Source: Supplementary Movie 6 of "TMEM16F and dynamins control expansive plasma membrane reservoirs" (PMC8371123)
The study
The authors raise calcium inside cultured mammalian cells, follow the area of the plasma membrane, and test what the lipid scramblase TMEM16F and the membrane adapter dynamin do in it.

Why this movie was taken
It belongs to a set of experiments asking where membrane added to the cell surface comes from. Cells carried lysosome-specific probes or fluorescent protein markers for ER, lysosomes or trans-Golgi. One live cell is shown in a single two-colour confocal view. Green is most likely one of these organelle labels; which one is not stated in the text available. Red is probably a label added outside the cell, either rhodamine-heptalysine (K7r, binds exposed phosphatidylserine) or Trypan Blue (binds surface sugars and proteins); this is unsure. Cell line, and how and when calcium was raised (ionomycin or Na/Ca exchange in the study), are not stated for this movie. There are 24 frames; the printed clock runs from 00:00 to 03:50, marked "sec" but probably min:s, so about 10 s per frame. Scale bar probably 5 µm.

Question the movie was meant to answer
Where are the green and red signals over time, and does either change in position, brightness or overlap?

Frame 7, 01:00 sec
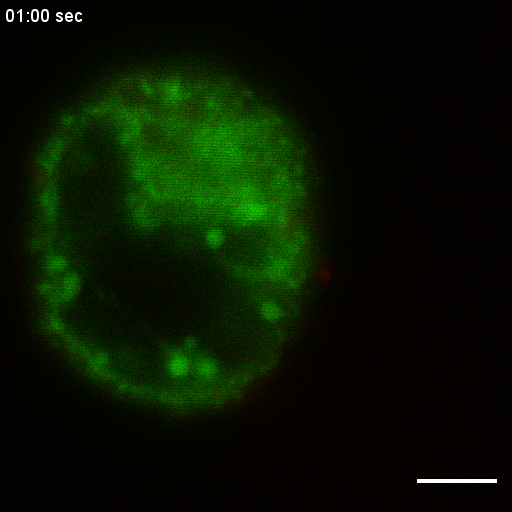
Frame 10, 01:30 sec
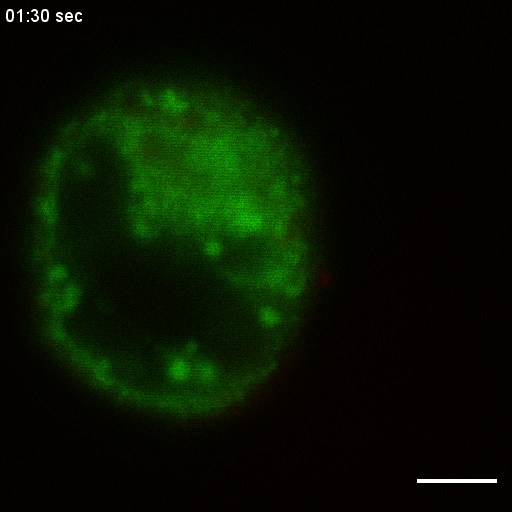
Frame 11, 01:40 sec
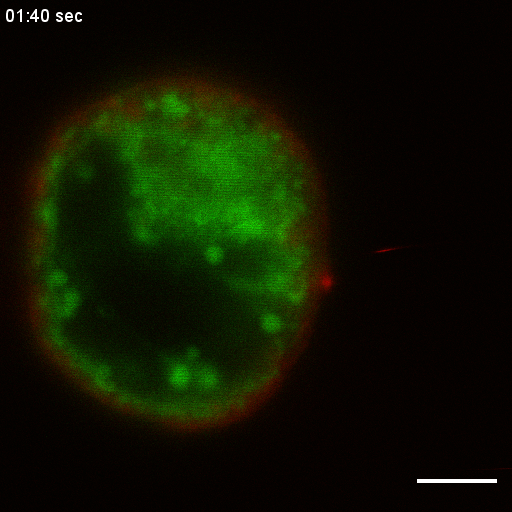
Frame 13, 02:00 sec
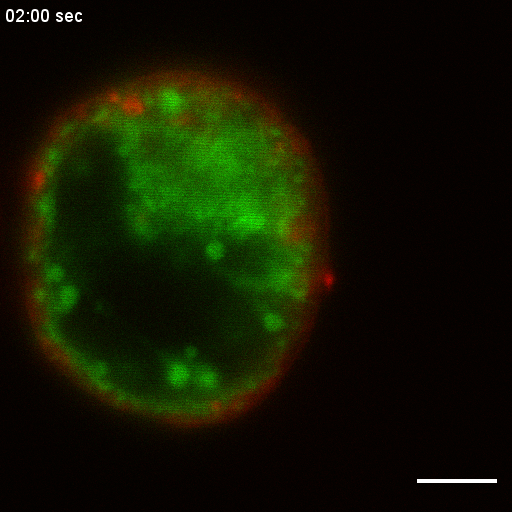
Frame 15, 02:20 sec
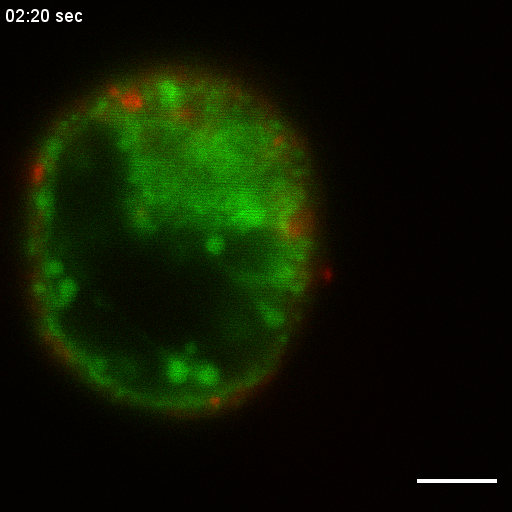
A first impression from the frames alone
Marker-free gaps appear in the cytoplasm before external label later fills the same places. Frames: from about 01:00 to 01:30 small dim gaps appear in the marked cytoplasm, where the first frames looked more even. Compared with neighbouring bodies, the deep labelled structure (clear from 03:00, bright at 03:40-03:50) and the labelled site beneath the near-edge body (from 01:50) seem to lie in these same gaps. The deep gap stays nearly unlabelled through the whole 01:40-02:10 exposure. Inference: the compartments may have formed as vacuoles or deep infoldings around 00:50-01:00 and only later become accessible or filled, so label would report access rather than formation. Established knowledge: cells returning from osmotic swelling can form plasma-membrane vacuoles open to the outside. Earlier notes recorded a gap and the later structure but did not link them. A focus shift near 01:00 could reveal existing vacuoles, so formation itself is not shown.

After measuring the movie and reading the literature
One marker-poor spot later takes up dye
In one cell, a spot about 1.7 µm wide with little of the cell's internal-membrane marker was probably there from the start and lit up with outside dye only minutes later, but such marker-poor spots in general filled with dye no more often than chance.

The test that a general claim needs came out against it. Among 27 marker-poor holes in the cytoplasm at 01:00-01:30, 7 held external dye at the end, exactly the depth-matched chance rate of 26%. And 21 of 27 holes were already there before 00:50, so most did not form at 01:00. The decisive tests of opening, z-stacks and a bath volume dye, cannot be run on one plane.

The movie shows one cell with a green marker that is most likely KDEL-YFP, filling the ER, and Trypan Blue, which lights cell membrane reached from outside. What survives is one site in one cell. At the deep site the structure that brightens at 03:30-03:50 is about 1.7 µm wide and lies within about 0.2 µm of a dark spot seen at 01:00-02:10. Red excess reaches 7 in the first strong pulse and 112 in the second, although the rim is nearly as bright in both. Dye dose therefore does not explain the delay. The dark spot is visible from frame 1, which meets the reader's own refuting condition for formation, and it strengthens the idea that dye reports late access or arrival.

Several results weaken even this. The spot lies 0.3-0.6 µm from its later centre in early frames and its darkest patch wanders by about 1 µm. It is not unusually dark among comparable windows (7.5-12th percentile, frames 1-14). Its red signal rises while no dye is in the bath, as expected if a labelled compartment moved in or came into focus.

The second site, near the edge, fits only partly. Its gap deepens, but weak red is there from frame 1 and the dark and red centres are 0.6-0.7 µm apart. Across 38 red peaks, marker is below chance from 01:00 but not earlier; 26 newly labelled ones reach this only at 03:00-03:20. The section itself changes between frames 6 and 7 (correlation 0.71), so ER displacement and focus cannot be told apart.

The source paper reports deep compartments that take and lose dye after calcium and lack ER marker. Its figure for this experiment, Supplementary Fig. 7, does not follow gaps before labelling. Three other movies lack an ER marker, so repetition is untested. The likely account is ordinary: surface compartments and ER occupy separate space. Opening of a pre-existing closed compartment at this one site remains possible at about 25%.

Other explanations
(1) A labelled compartment moved, grew or shifted in focus into a pre-existing ER-poor space. For: red rises from 10.0 to 17.9 in frames 18-21 with dye out of the bath; labelled bodies lie between it and the edge. Against: the largest rise needs new dye. 35%. (2) Chance overlap with patchy ER: 7 of 27 holes fill against 26% expected (38), and the site was chosen by eye. 25%. (3) New vacuoles or infoldings formed at 00:50-01:00. Against: deep hole present in frame 1, and 21 of 27 holes persist from before. Not excluded at the near-edge site. 10%. (4) Compound or sequential fusion via an earlier-opened compartment: untested, 5%. (5) Separate question, timing: the apparent onset at 01:00 reflects a focus or shape change, 70% (22). (6) Dye quenching or absorption makes the hole: rejected, the hole precedes dye.

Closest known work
Nearest is the source, PMC8371123 (opened): deep dye-accessible compartments after Ca, lacking ER marker. What is left as new is only one site followed as marker-poor before its label. PMC6345885 (opened by keyword): Ca and TMEM16F drive membrane expansion, membrane source left open; no gap tracking. PMC3751737 (opened by keyword): constitutive surface-connected vacuoles in macrophages; same kind of deep connected compartment, no Ca-triggered access. PMC4698757 (abstract only): impermeant dyes show surface invaginations being separated, the reverse direction. Vacuole-like dilations are established knowledge; searches 23 and 32 returned no direct paper.

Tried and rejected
Gap-then-fill as a general pattern: rejected at this sample size (27 holes, p 0.58). Contrast of the darkest patch (0.71) as proof of persistence: withdrawn, since it picks the darkest spot in a 21 px window; fixed-mask core values are 0.86 (1-3), 0.79, 0.82 (4-6), 0.80 (7-14), 0.87 (15-18), 0.80-0.81 later (21). Dye quenching as cause: rejected. Unequal dye dose: rejected from rim brightness (22). Movie 7 as a repeat: unsuitable marker. The 38-peak test used the deep site's registration across the cell, so distant peaks may be displaced. Dark-spot positive control worked (44 peaks, p <0.001). Control with frames 1-3 red peaks gave the opposite sign (p 1.0) (26).

